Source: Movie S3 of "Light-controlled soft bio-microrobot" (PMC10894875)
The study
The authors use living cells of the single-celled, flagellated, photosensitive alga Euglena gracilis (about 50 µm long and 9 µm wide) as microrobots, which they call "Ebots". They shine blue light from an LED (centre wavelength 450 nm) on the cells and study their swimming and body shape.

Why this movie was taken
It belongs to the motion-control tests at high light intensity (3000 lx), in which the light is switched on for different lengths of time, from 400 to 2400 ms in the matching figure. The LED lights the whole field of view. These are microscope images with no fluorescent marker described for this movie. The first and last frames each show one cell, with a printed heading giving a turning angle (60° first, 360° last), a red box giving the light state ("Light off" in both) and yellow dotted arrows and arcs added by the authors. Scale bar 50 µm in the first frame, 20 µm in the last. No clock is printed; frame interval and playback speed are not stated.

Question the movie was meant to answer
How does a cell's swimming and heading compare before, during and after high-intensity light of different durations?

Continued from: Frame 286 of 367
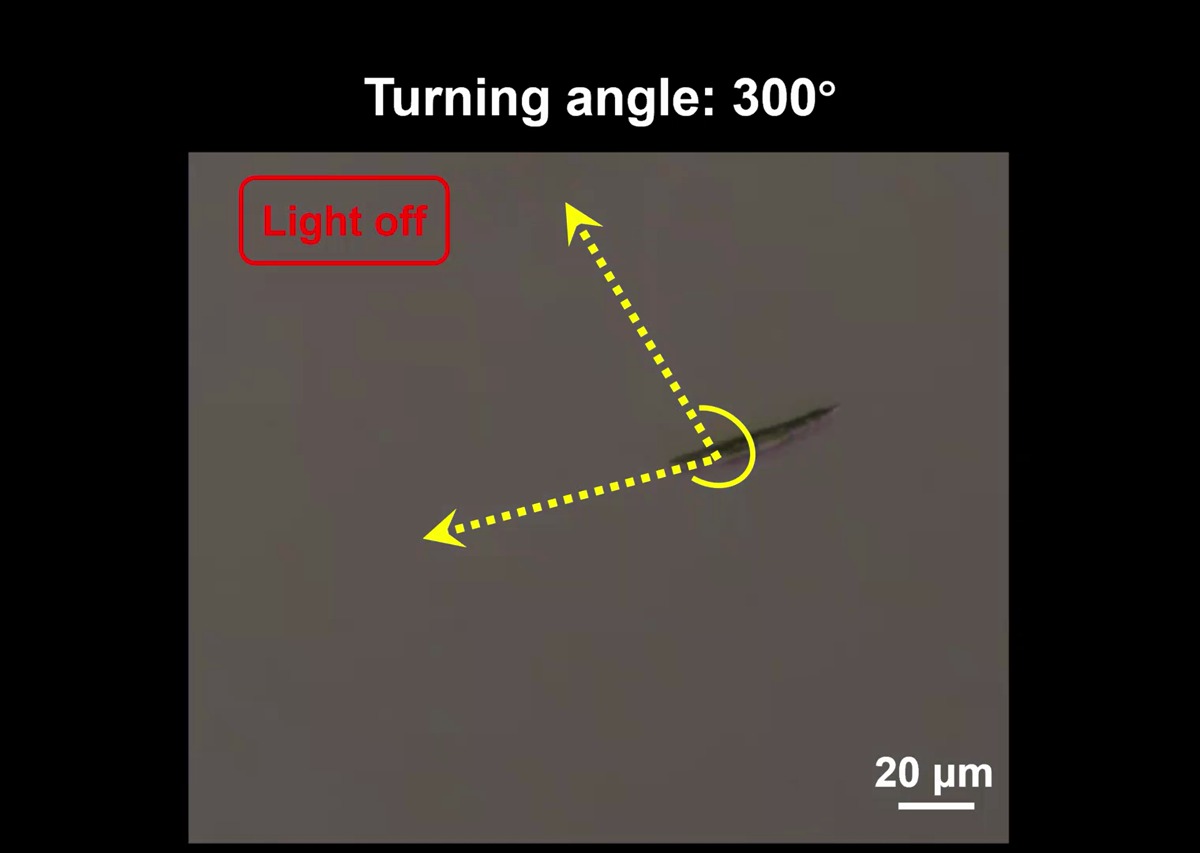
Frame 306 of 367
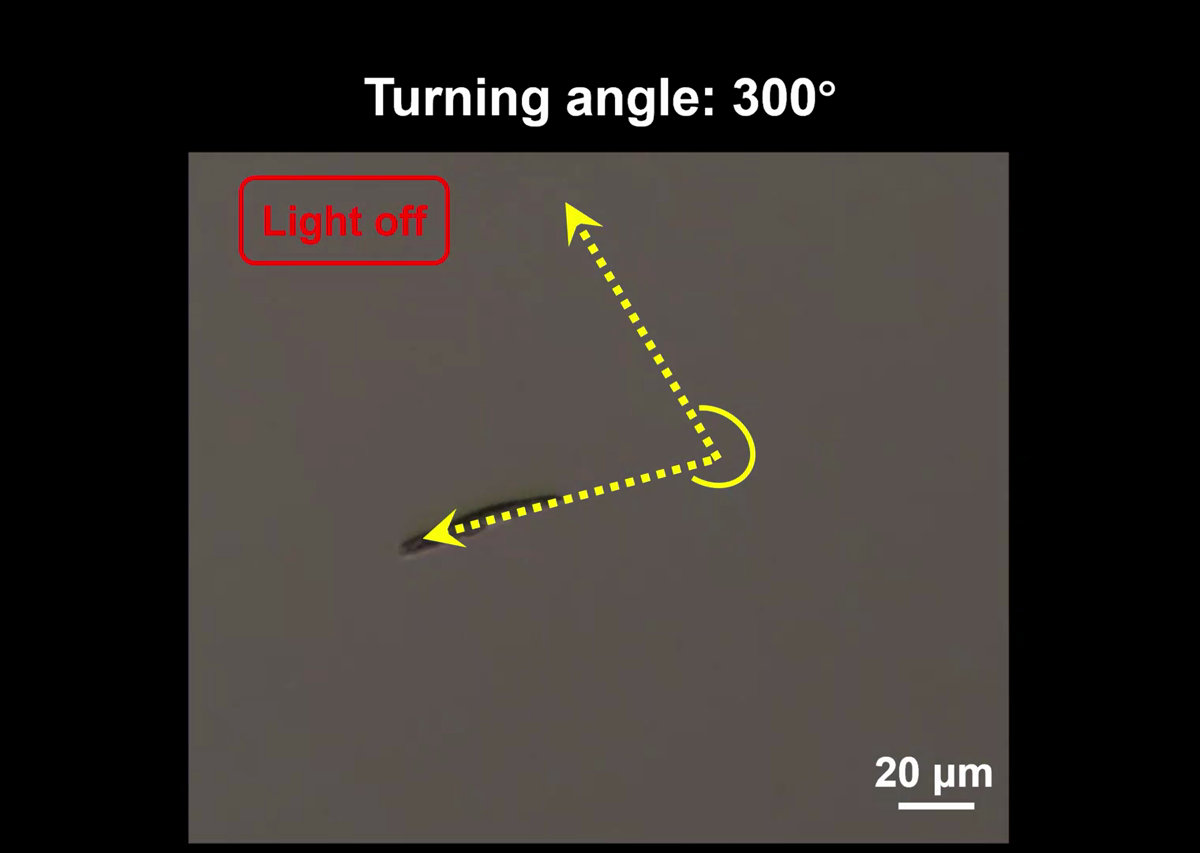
In darkness this Euglena leaves its turning mode and cruises away on the new course. It gains only about 2 µm per frame at first, then mostly 3.5-5.5 µm, close to its pace just before the turn, and covers about 75 µm in all. Forward thrust therefore returns gradually, probably as leftover cAMP is broken down and the flagellum resumes its forward-pulling beat.

The blunter end with the pale gap leads and the fine tail trails, which settles the polarity left uncertain after the loop and supports the long way round. The axis swings about 11° further along the arc just after light-off, then rocks back across the path. The net course stays within a few degrees of the outgoing arrow, about 285° from the original. That first swing could be residual turning, but the later rocking, with the body alternately broad and slim, fits renewed helical rolling. The body stays about 45 µm long, so recovery needs no visible pellicle contraction.

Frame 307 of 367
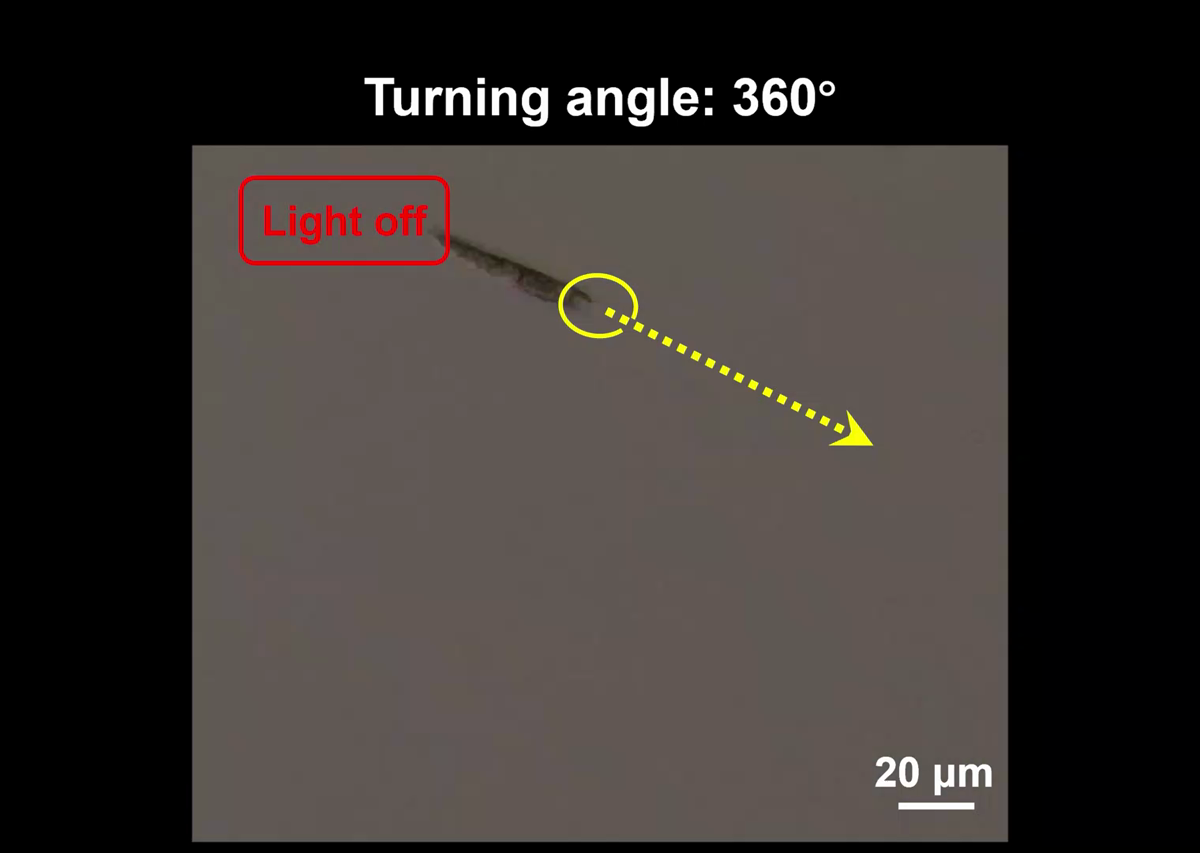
The 360° trial opens with a Euglena cell, possibly another individual, in its dark swimming form: a slender spindle at least 45 µm long, with no pellicle rounding. Nothing here continues the previous cell's run, and a single dark view shows neither movement nor a light response.

The blunter end has a pale notch and faces along the drawn arrow, while the body tapers away behind. By the polarity seen in earlier trials this is probably the front, and the body axis lies within a few degrees of the arrow, so the cell will probably swim that way. The notch could be near the reservoir, the pocket from which the flagellum emerges in Euglena, but it is not resolved well enough to say.

A full rotation should return the cell to its starting heading, so the final course alone cannot separate it from no turn. The test is whether the front sweeps through every intermediate direction under blue light, as expected if the flagellum keeps its turning beat while cAMP production continues.

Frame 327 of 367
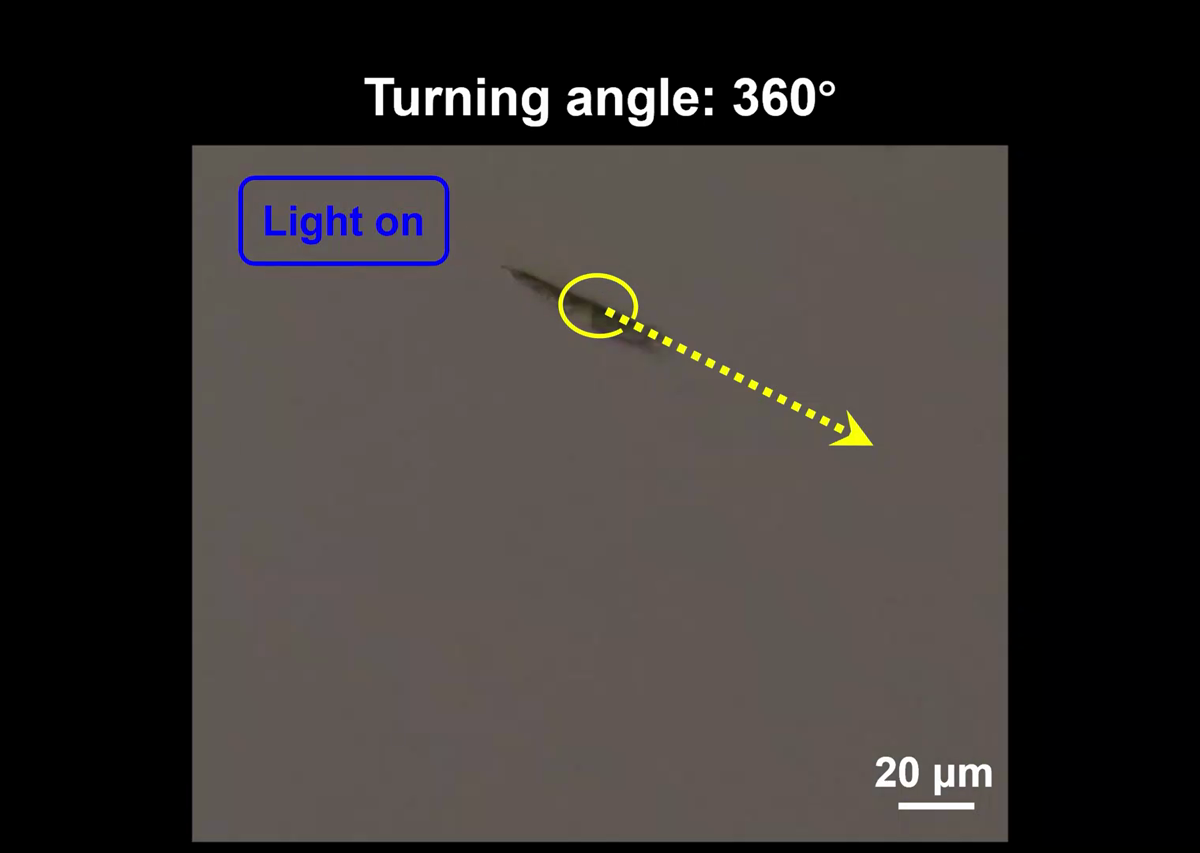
This Euglena is still cruising forward and shows no light response yet. Its blunter end leads and its fine tail trails as the body advances about 20 µm close to the drawn line, which confirms the polarity inferred in the last note. The early part probably includes an editing hold; in the last few frames the cell gains about 3 µm per frame, close to the 300° cell's cruising pace, so flagellar thrust appears steady.

The label now reads "on", but the field is not visibly brighter. As in earlier trials, effective blue light may not yet have reached the photoactivated cyclase, so this view cannot measure a lag.

The body axis stays within a few degrees of the course. Its outline and the arrangement of chloroplasts and paler areas change as it advances, probably because the cell is rolling, though focus could contribute. It remains a spindle about 45-47 µm long, without pellicle contraction.

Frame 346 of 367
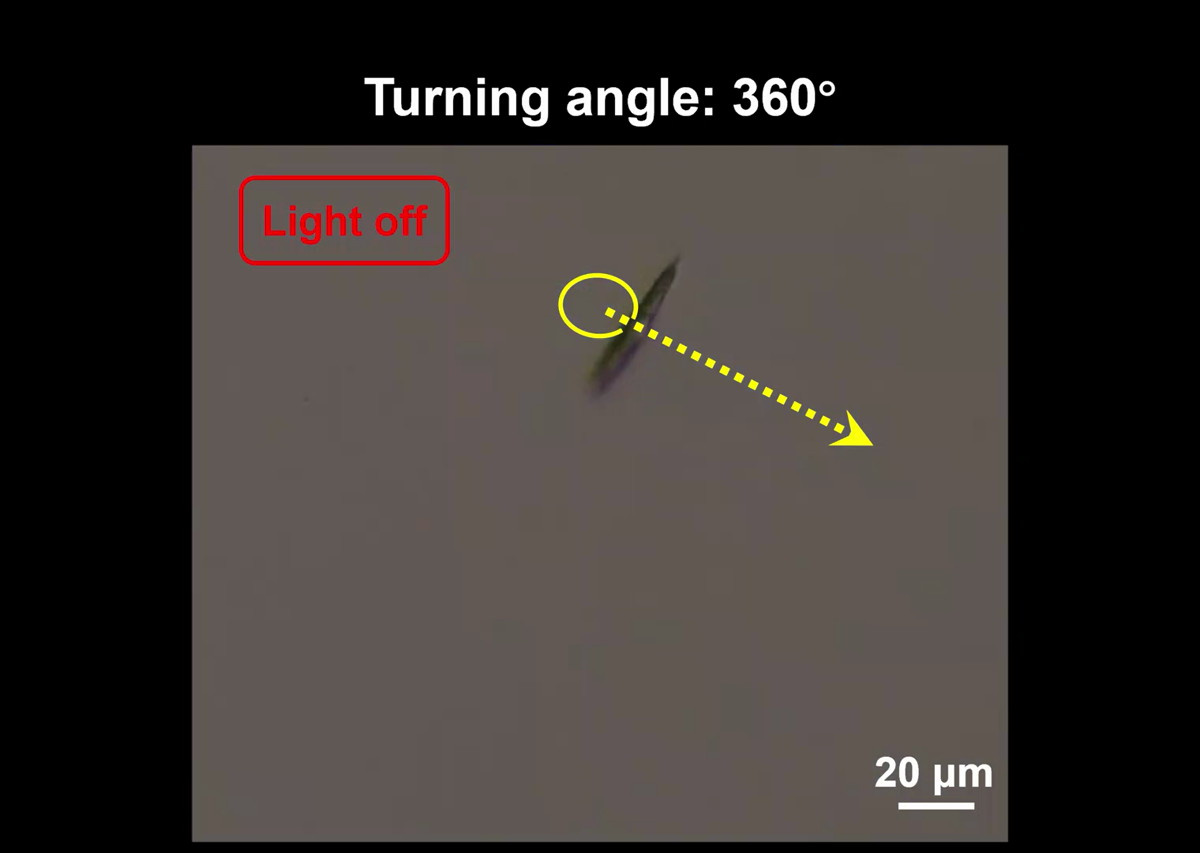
The cell passes the test set earlier: its front sweeps continuously through successive directions under blue light, so this is a real rotation and not an unturned run. It first holds its course for roughly another 10 µm, then swings one way through about 230° by the last lit frame. In the first dark view it has turned about 265°, leaving about 95° to complete a full circle.

The body's centre stays within a loop only about 10-15 µm across, so thrust is again spent mostly on turning, probably because sustained cAMP production holds the flagellum in its sideways-pushing beat. The spindle remains about 40-45 µm long with its fine tail opposite the leading end, so pellicle contraction is not needed.

Rotation mostly runs at 12-20° per frame, then rises to about 23° in the last lit step and about 33° in the step into darkness. The rise starts before light-off, so darkness alone cannot explain it. Changing beat or roll could, but so could uneven playback or an editing cut.

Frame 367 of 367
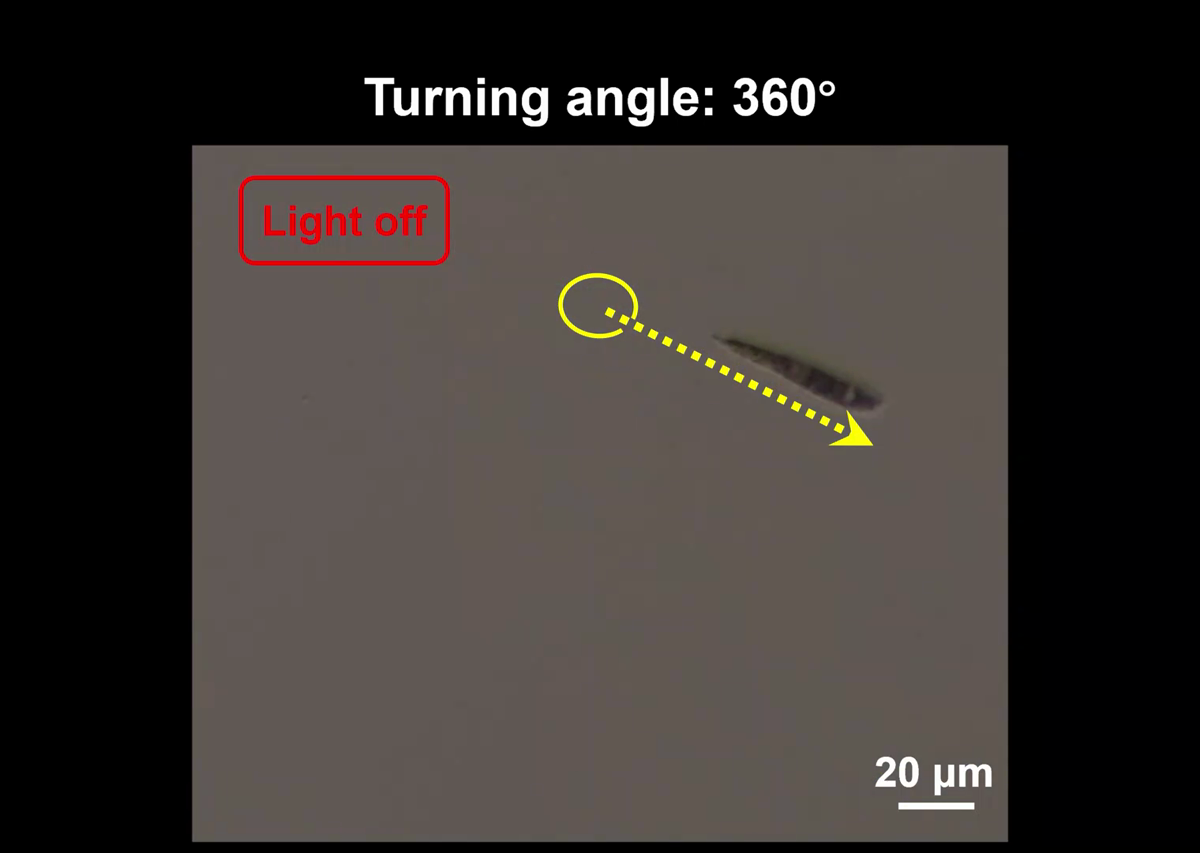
The cell completes its full circle in the dark, then returns to straight cruising. Its blunt front turns through the remaining 95° or so in the same direction within seven frames, at about 18° per frame at first and then about 10°, and stops close to the original heading. Rotation therefore clearly outlasts the light. Leftover cAMP could keep the flagellum in its turning beat, but in other Euglena cells cAMP falls to its dark level about 200 ms after light-off (PMC13024336). A slower step after cAMP may therefore matter; with no frame interval, the two cannot be told apart. The large step across light-off was not sustained, so it gives little support for a separate light-off response.

Once aligned, the cell advances about 34 µm, blunt end first, rising from about 2 to nearly 3 µm per frame, close to its pre-light pace. Its path lies about 6° off the arrow. The body looks slightly bowed as the turn ends, which could be mild pellicle flexing or a different roll view, but it stays 45-48 µm long.

Under uniform light nothing marks the original direction, so the match probably reflects when the turn ended, not homing.

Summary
Euglena swims with a front flagellum that pulls the cell forward as it rolls. In blue light, photoactivated adenylyl cyclase makes cAMP. This probably shifts the flagellum into a sideways-pushing beat, although neither cAMP nor the beat is seen here. No clock is printed, so times are frame numbers.

Six trials, possibly with different cells, follow one pattern: dark cruising, a lag of a few lit frames, a one-way pivot with little forward progress, then renewed swimming. The 60° turn began in the last lit frame, was mostly done by frame 37, and gave way to straight cruising by 62. The 120° turn took place between about 96 and 114. The 180° cell pivoted under light by 170 and swam back by 185. The 240° cell swept about 250° by 228, then swung back about 30° in the dark. The 300° cell turned in two bursts, reached about 285° by 286 and cruised by 306. The 360° cell had turned about 230° when the light ended and completed its circle in the dark by 353. Each cell recovered an extended spindle form.

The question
The movie answers this partly. Before light, cells cruise blunt end first on a steady heading (frames 17-31, 140-157, 323-327). During light, they first hold course, then pivot with little net travel (99-106, 162-171, 210-228, 272-285, 332-345). Afterward, turning continues briefly in the dark in five of six trials, then stops, and forward swimming returns on the new heading (37-62, 114-123, 174-184, 286-306, 353-367). The 120° cell regains its own pre-light pace; only the 240° cell is still clearly slow when its clip ends.

The effect of duration is not shown directly, because pulse length and frame interval are missing. The field is lit for 5, 12, 14, 22, 20 and 18 frames in the 60° to 360° trials, so lit frames do not simply track angle unless playback differs. There are no repeats or unlit controls.

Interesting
Turning can outlast the light. The 360° cell turned about 95° more after the first dark view, and the 180° cell about 35°. A high-light cell in the authors' Movie S1 also turned on in the dark. The persistence is clear; the cause is a guess. Cyclase knockdown removes the step-up response (PMC5325543), but cAMP falls to dark level within about 200 ms of darkness (PMC13024336), so a slower downstream step is possible. The 240° cell instead swung back, so a light-off response is also possible. Timed high-speed imaging with phosphodiesterase inhibition would test this.

The pivots run one way under light, suggesting that rolling, which would keep redirecting the turn, is reduced. The rate is less uniform: the 240° and 300° cells alternate bursts with near-stalls, which may be biological or uneven playback. I am confident of the one-way swing, less so of the roll. High-speed imaging of the flagellum and of surface landmarks, with pulses timed to known roll phases, would test it.

The 240° and 300° cells briefly looked about 25-30 µm long mid-turn, then recovered. The 300° cell's front blurred at that moment, so tilting out of the focal plane is more likely than a pellicle contraction. In the authors' Movie S5, a cell that truly contracts bends and rounds into a ball, which is not seen here. Two-plane or three-dimensional imaging would separate them: only true contraction should shorten the cell's three-dimensional length.

